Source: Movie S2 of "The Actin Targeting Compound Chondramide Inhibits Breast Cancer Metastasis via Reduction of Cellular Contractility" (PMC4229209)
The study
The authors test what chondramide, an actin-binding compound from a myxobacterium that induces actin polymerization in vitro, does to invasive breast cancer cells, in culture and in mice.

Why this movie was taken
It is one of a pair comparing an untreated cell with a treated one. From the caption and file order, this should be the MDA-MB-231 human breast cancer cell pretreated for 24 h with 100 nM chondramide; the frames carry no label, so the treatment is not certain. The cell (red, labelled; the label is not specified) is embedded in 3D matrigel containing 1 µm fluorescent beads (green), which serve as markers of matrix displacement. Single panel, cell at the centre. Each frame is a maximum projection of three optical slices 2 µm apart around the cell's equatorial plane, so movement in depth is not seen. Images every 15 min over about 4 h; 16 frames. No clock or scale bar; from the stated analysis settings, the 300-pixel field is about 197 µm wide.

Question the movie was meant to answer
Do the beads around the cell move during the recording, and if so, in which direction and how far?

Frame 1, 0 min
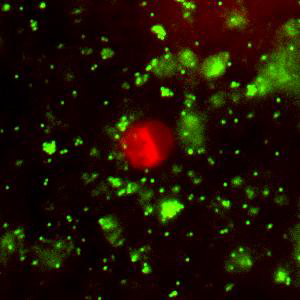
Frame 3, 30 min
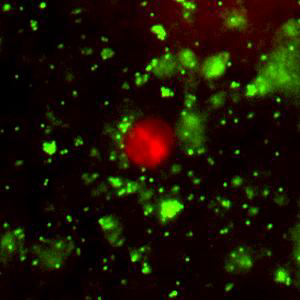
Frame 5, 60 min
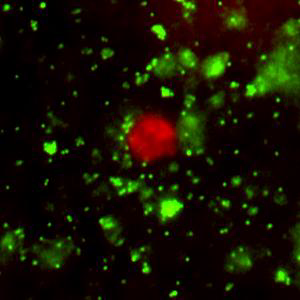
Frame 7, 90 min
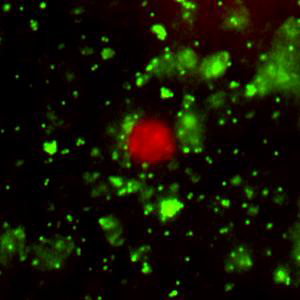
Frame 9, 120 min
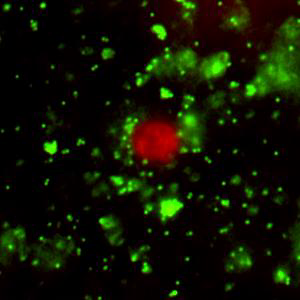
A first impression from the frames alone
The internal pattern turns the same way (anticlockwise) in two separate bouts. From 0 to about 45-60 min the boundary goes from steep to shallow, and the brightest region moves from lower right through right to upper right. After an almost even phase at 90-135 min, a bright crescent faces right at 150 min, upper right at 165 min and top by 180-195 min, then stops. Both bouts turn anticlockwise as viewed. The notes call this rolling but do not note its consistent direction. Persistent rotation is known in mammary acini, where motion is multicellular; a single or doublet cell turning in bouts, with putative actin stabilisation, would be unusual. Whether the feature is the same one in both bouts is inferred.

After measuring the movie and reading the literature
Cell's bright patch turns, but not persistently
In one treated cell the bright patch swings anticlockwise twice but goes back about 50 degrees in between, cannot be shown to be the same patch both times, and the one untreated cell's patch also shifts, so a persistent or drug-linked spin is not shown.

The tests that matter most came out against persistent turning or cannot be run. Early and late patterns, after best rotation, correlate at a median of 0.71, below the 0.77 between two unrelated cells. Frame 5 is not a simple rotated copy of frame 1 (0.63, against 0.75 for its mirror image). Without depth, nuclear or membrane markers, the cause is untested.

What is seen is real. In the one treated cell the brightest region swings from lower right (-48 degrees) to upper right (+39) in the first hour, and from just below right (-13, 135 min) to the top (+107, 195 min), then roughly stops. Two of two bouts are anticlockwise as displayed. Registration, which recovered a synthetic 30-degree turn, agrees on every step of both bouts. Step by step, bout 1 fits turning better than mirror images do; bout 2 only slightly. Bead drift, focus and the late display change do not account for the swings.

The first reader missed what lies between: the bright sector goes back about 52 degrees clockwise as the pattern evens out. Registration finds almost no in-plane turn there, suggesting tilt in depth or a change of which region is bright. Two bouts sharing a sign has an even chance.

Nor is there a drug link. Fig 6A labels matching starting images as 100 nM chondramide for this cell and DMSO for the Movie S1 cell. The DMSO cell's bright part faces up for 150 min, then lower left and bottom; that change has no resolvable path. So 0 of 1 other movie repeats the two bouts, 1 of 1 shows a changing interior, and one cell per condition allows no comparison.

My best explanation (about 50%, inferred) is tumbling of a rounded body about changing axes in its pocket. Redistribution of label or contents inside a still cell is close behind (about 30%). Beads beside the cell are not carried round beyond error, which fits slip or internal movement. Whether this is one cell or two is open: at about 33 um it is large, yet nearly circular (axis ratio 1.08), and the control is the same.

The paper analyses bead motion only and mentions no rotation. The nearest paper opened shows isolated Caco-2 carcinoma cells turning nucleus and cytoplasm with fixed handedness, stopped by jasplakinolide. Only the setting is new here, and one cell cannot carry more. Full-depth imaging with nuclear and membrane markers in many cells would decide.

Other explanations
1. Redistribution of label or contents (nucleus, organelles, cytoplasm) in a stationary cell: about 30%. For: late patterns match early ones no better than unrelated cells do; pattern not kept over bout 1; near-cell tangential bead motion -0.71+-0.45, +0.03+-0.32, +0.42+-0.29 px, none beyond error (search limited to 5 px, and a slipping cell would not drag beads). Against: stepwise match above mirror in bout 1.
2. Persistent anticlockwise rotation of one body: about 8%. For: in-plane registration steps positive or zero to frame 14, total +225. Against: backward swing, lost identity, one cell, and two bouts share a sign by chance half the time.
3. Focus, drift or display artefact causing the whole effect: under 5%, since far beads and focus are stable and rescaling comes only at frame 14. Unseen depth motion may still change which part is brightest; that is part of the best explanation.
4. Chondramide causes it: not supported, about 5%. One cell per condition; the untreated cell also changes; jasplakinolide, another F-actin stabiliser, stopped nuclear rotation in Caco-2.
The remainder is unassigned.

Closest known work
Nearest opened: PMC12387757 (passages). Isolated Caco-2 carcinoma cells on flat substrates rotate nucleus and cytoplasm clockwise viewed from above, none counterclockwise; this needs F-actin and stops with jasplakinolide. Same: turning inside an isolated carcinoma-derived cell, actin drug. Differs: spread 2D cells, nuclear landmarks, 22 cells, steady direction; here one rounded cell in matrigel, unknown label and view side, intermittent and partly reversed. Left as new: only the setting (one chondramide-treated MDA-MB-231 cell in 3D matrigel).
PMC4686989 (opened by keyword): model of coherent rotation of confined epithelial groups; multicellular and computed.
PMC9943890 (not opened; abstract): collective rotation of T84 colonies.
PMC3277511 was tried as a remembered lead and is not in the open collection; not tested.
Nothing found for MDA-MB-231 turning in matrigel; title/abstract search only.

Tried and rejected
Intensity-weighted centroid angle over a loose mask: included bleed-through and background after frame 14; it gave a different path (-65 at frame 10, 153 at frame 14) and was dropped for that reason. Rigid registration as proof of identity: fails across bouts, across the pause and across the whole of bout 1. Bead circulation as a sign of rotation: none beyond error. Doublet as the committed reading: dropped because the outline is nearly circular. Movie S1 as a second anticlockwise case: rejected because the frame 11-12 step is ambiguous (leave-out estimates 10 to 155) and its mirror image fits better than the real frame (0.93 versus 0.82), although later steps (frames 12-16) sum to +45.

